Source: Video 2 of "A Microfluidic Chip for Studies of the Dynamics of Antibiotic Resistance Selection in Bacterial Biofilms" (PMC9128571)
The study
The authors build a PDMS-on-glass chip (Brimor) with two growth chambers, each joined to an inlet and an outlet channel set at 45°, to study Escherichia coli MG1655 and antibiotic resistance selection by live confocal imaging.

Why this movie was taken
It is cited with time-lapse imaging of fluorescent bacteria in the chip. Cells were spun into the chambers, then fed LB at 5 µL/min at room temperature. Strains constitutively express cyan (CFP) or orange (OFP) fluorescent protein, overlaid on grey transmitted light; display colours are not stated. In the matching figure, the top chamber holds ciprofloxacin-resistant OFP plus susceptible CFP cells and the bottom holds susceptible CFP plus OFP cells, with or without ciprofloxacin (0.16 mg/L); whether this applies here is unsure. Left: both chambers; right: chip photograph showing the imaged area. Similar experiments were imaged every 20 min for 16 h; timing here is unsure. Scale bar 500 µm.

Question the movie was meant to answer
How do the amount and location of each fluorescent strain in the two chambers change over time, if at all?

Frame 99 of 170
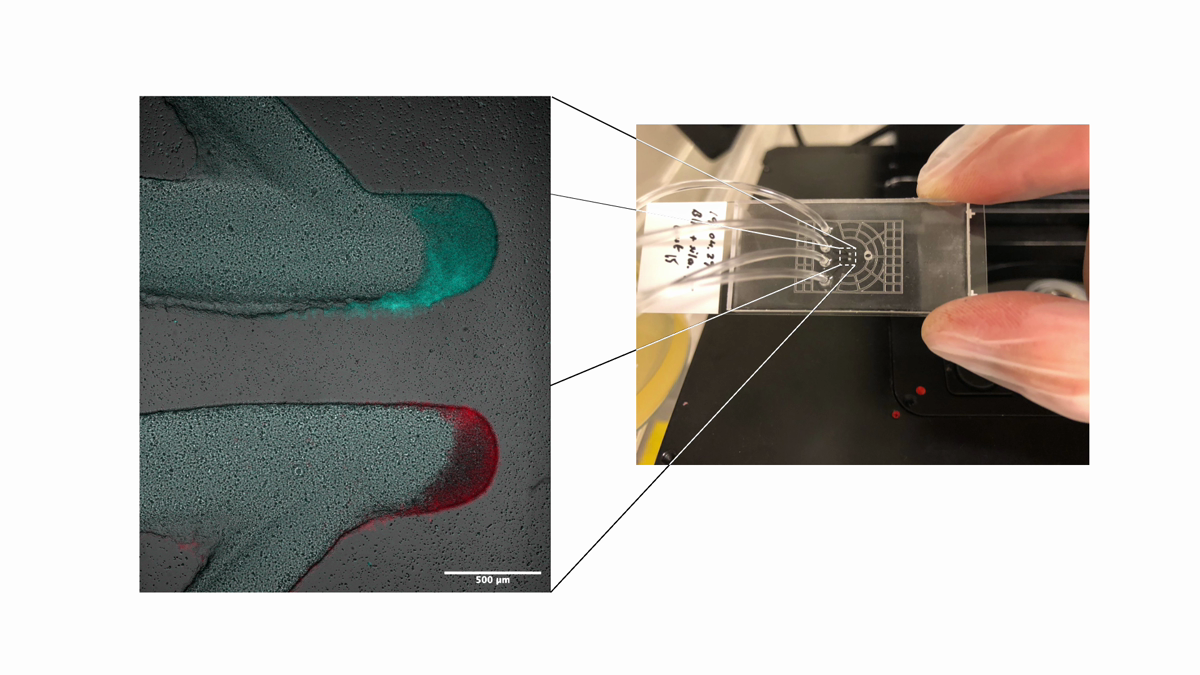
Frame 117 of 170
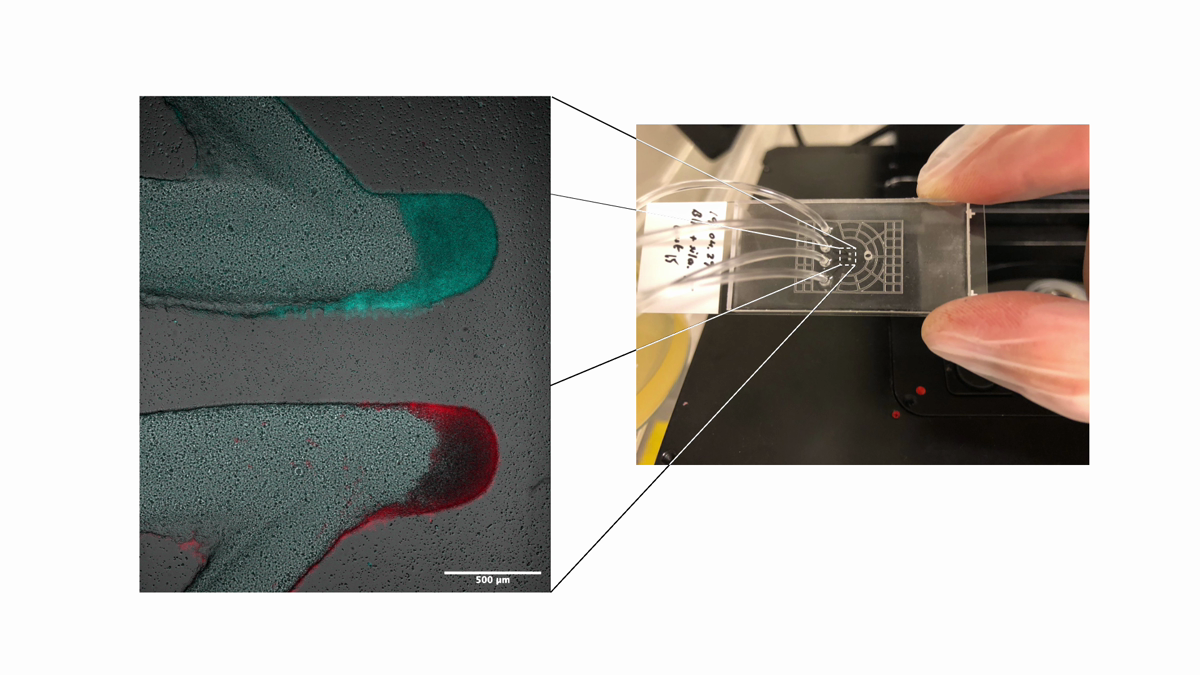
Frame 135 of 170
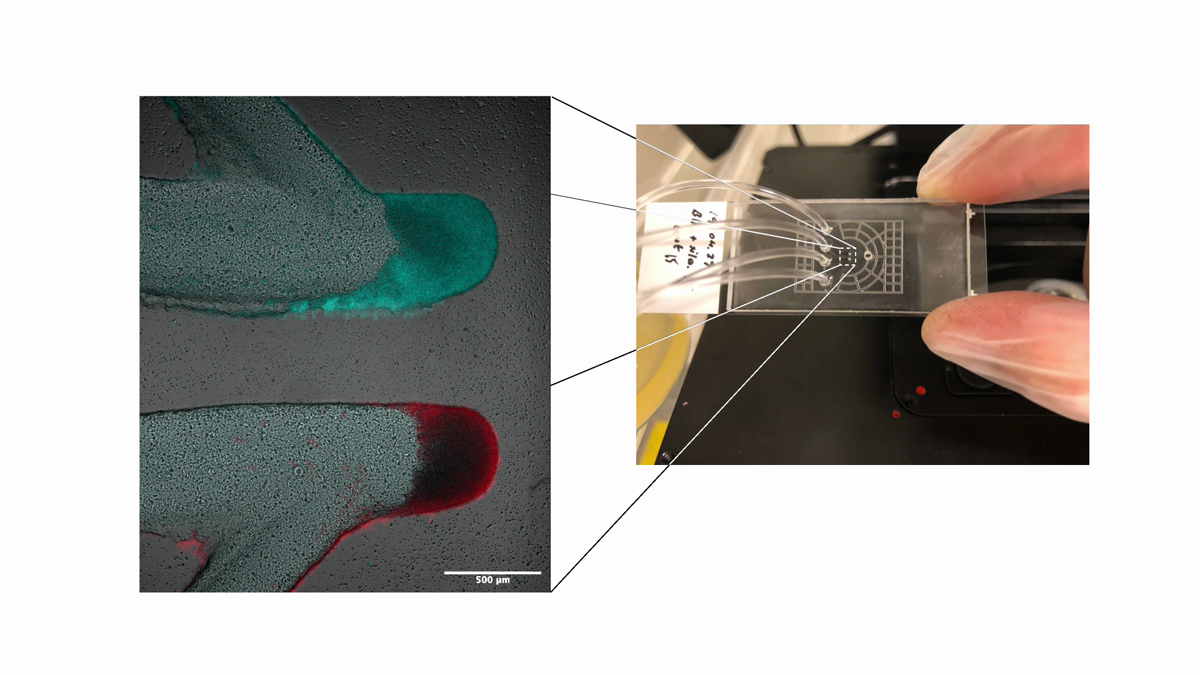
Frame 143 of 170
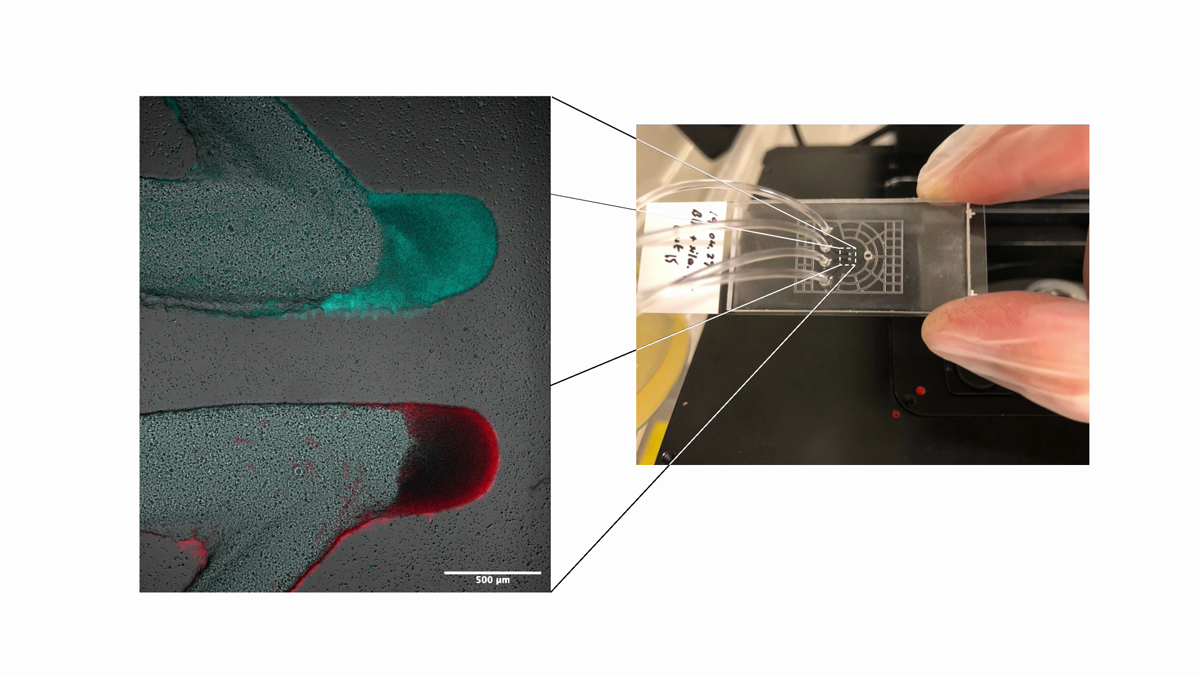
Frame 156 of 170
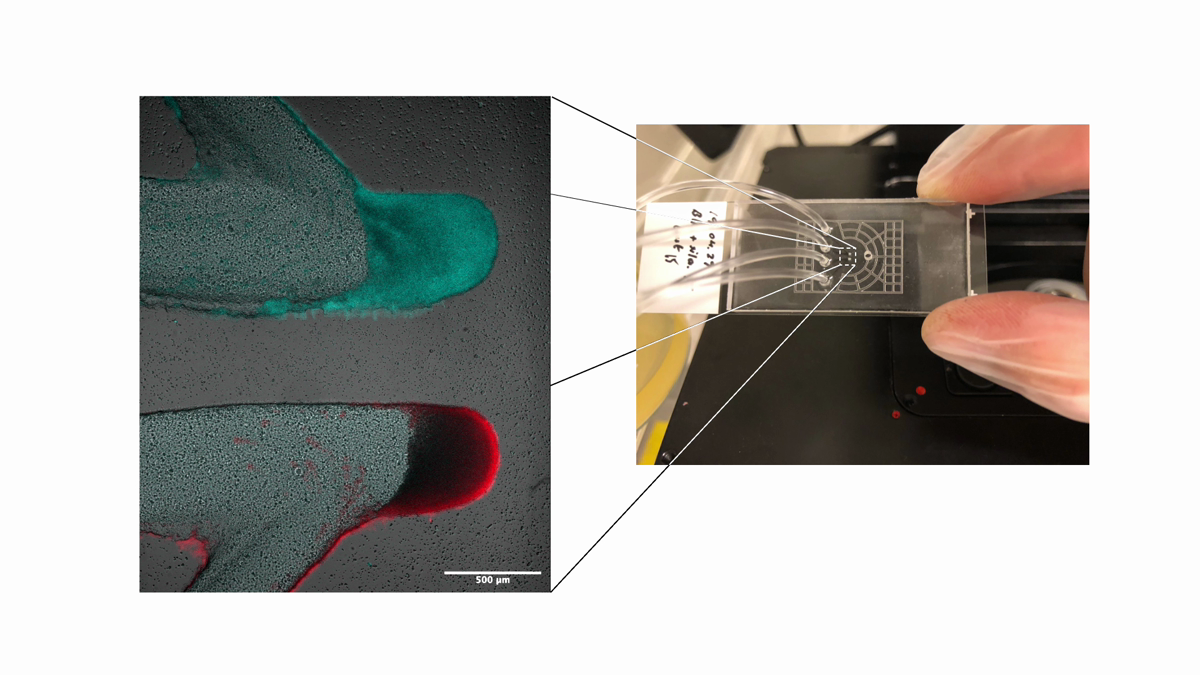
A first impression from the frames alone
OFP biomass is dark right up to its medium-facing front and bright only at the PDMS wall. Seen: from about frame 125 the dark, low-OFP zone reaches the front through mid-chamber. No bright layer faces the flowing LB, while the end-wall rim keeps brightening. A simple model of starvation or oxygen loss in the core predicts two bright edges, one at the wall and one at the medium. The earlier notes explain the dark core by supply gradients and do not address the missing medium-side layer. Inference: the gradient may reflect cell age, with young, fast-dividing cells at the front diluting slowly maturing OFP and older cells at the wall having matured it in oxygen from PDMS. Other options are oxygen-poor medium at the front, looser or vertically structured packing, or light loss through thick biomass.

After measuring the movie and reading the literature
Red glow ends up only along silicone walls
In one plug of red-labelled E. coli growing in a silicone chip, the red light ends up only along the walls and not at the edge facing fresh medium, a pattern that resembles published cases where the red protein lacks oxygen away from silicone, although oxygen was not measured here.

The tests that would settle the cause (oxygen sensing, z-stacks, separated channels, an oxygen-independent tag) cannot be run on this file. What follows is one orange-fluorescent E. coli plug in one movie.

Seen: the plug ends up glowing only along its silicone walls. At frame 167 none of 9 row blocks has a bright layer facing the medium; at frame 158, 8 of 9 lack one. Red is 16 just behind the front and 161 beside the end wall, and the wall signal falls to 1/e in about 50 µm.

The first reader overstated the earlier frames. In the middle of the front, an orange layer appears in 8 of 19 sampled acquisitions, all consecutive (frames 111-141), for example 29 at the front against 9 behind at frame 128. By the stricter mean it covers 3 of 9 row blocks, so it is patchy. It then disappears.

Untested: why. The reader proposed that young, dividing front cells dilute a slowly maturing protein. Early plugs were bright at their front (63-82) after total orange had risen 37-fold in the chip, so dividing cells can be bright. But those early fronts lay within the wall rim, and growth was not measured, so dilution stays possible as a contributor.

Oxygen supply through the silicone fits better. The glow follows the PDMS walls, the chamber is almost stagnant in the paper's flow model, and an equally opaque cyan plug fades only about two-fold. The nearest paper, PMC6037777, found GFP and measured oxygen high at the PDMS edge and low in the centre of E. coli biofilm with even biomass, dim glass channels, and earlier failure of a DsRed-type protein. The orange protein here is dTomato.

Evidence against: oxygen lack does not erase mature protein, yet total orange fell 29% between frames 50 and 72 while the plug grew. Shedding, bleaching or optical loss must add to it. Wall signal dipped in both chambers; this could be shared physiology, but laser drift is not excluded. Orange also reaches the front in the ciprofloxacin chamber of Fig 2B, and the PDMS ceiling should supply oxygen too.

The source paper says the strongest signals often came from outer edges and shows an orange rim with cyan toward the medium in Fig 2B, leaving micro-gradients beyond its scope. What is left as new is the plug geometry and the brief orange front, in a single chamber. I judge this an ordinary case of a known reporter limitation, with one small unexplained episode.

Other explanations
1. Young, fast-dividing front cells dilute slow-maturing OFP (first reader). About 15% as main cause, about 40% as contributor. FOR: front cells get fresh LB; wall cells brighten late; some dilution is needed to explain red falling in place. AGAINST: early plugs read 63-82 at the front at frames 41-46, when total OFP had risen 37-fold in the chip (4,896 to 180,762), so dividing cells can be bright. This comparison is weak: the plug was then only about 20 px thick, so its front lay within the wall rim, and growth rate was not measured. The front layer in frames 111-141 also does not fit a simple age gradient.

2. Light loss, vertical structure or imaging conditions (about 20%). FOR: 5x/0.16 objective, one plane, opaque plug; the fall in total OFP and the dip in both chambers. AGAINST: an equally opaque CFP plug at shorter wavelength stays bright. No z-stack, so not excluded.

3. Shedding and replacement of the front by unlabelled or OFP-losing cells (about 8%). FOR: the patch vanished within frames 141-158, when the front stalled and slipped back at 153. AGAINST: the gradient follows the walls rather than forming sectors.

4. Looser packing at the front (about 2%). AGAINST: the transmitted image is as black at front as in the middle, though saturated black is a weak test.

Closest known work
NEAREST: PMC6037777 (opened). SAME: E. coli MG1655 biofilm in a flowing PDMS channel, constitutive GFP bright at the PDMS edge and dim in the centre despite even biomass, with matching measured oxygen and a glass control; mCherry loses proportionality to biomass even earlier (its spatial map was not in the passages read). DIFFERENT: thin layer on the floor of a 1 mm channel, not a dead-end plug. LEFT AS NEW: only the plug geometry, the colourless medium-facing front of a dTomato strain, and its brief patchy bright stage, in one chamber.

PMC3871705 (opened): theory and data for GFP in Pseudomonas colony biofilms set by oxygen, growth and turnover; no PDMS supply.

PMC6624017 (keyword passages): yeast colony device; only fabrication seen, not a match.

PMC10623331, PMC10318409, PMC11356062, PMC4926105 (abstracts only): related principles; not opened.

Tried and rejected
My first line profile (rows 505-525) lay on the lower wall and was discarded. Three-way unmixing was not attempted because the display colours looked nearly degenerate; R-G was used. Transmitted-lamp or display drift rejected by flat PDMS; laser drift not testable. CFP cells filling the dark core rejected: G is only about 17-22. Edge blending as the source of the transient front layer rejected: its R-G exceeds both neighbours. Other movies had no fluorescence. Searches for a front-specific description found none. On re-check, an earlier statement that the lower front always lacks OFP was narrowed (frame 146 is an exception), and confidence in oxygen was lowered because total OFP fell between frames 50 and 72.

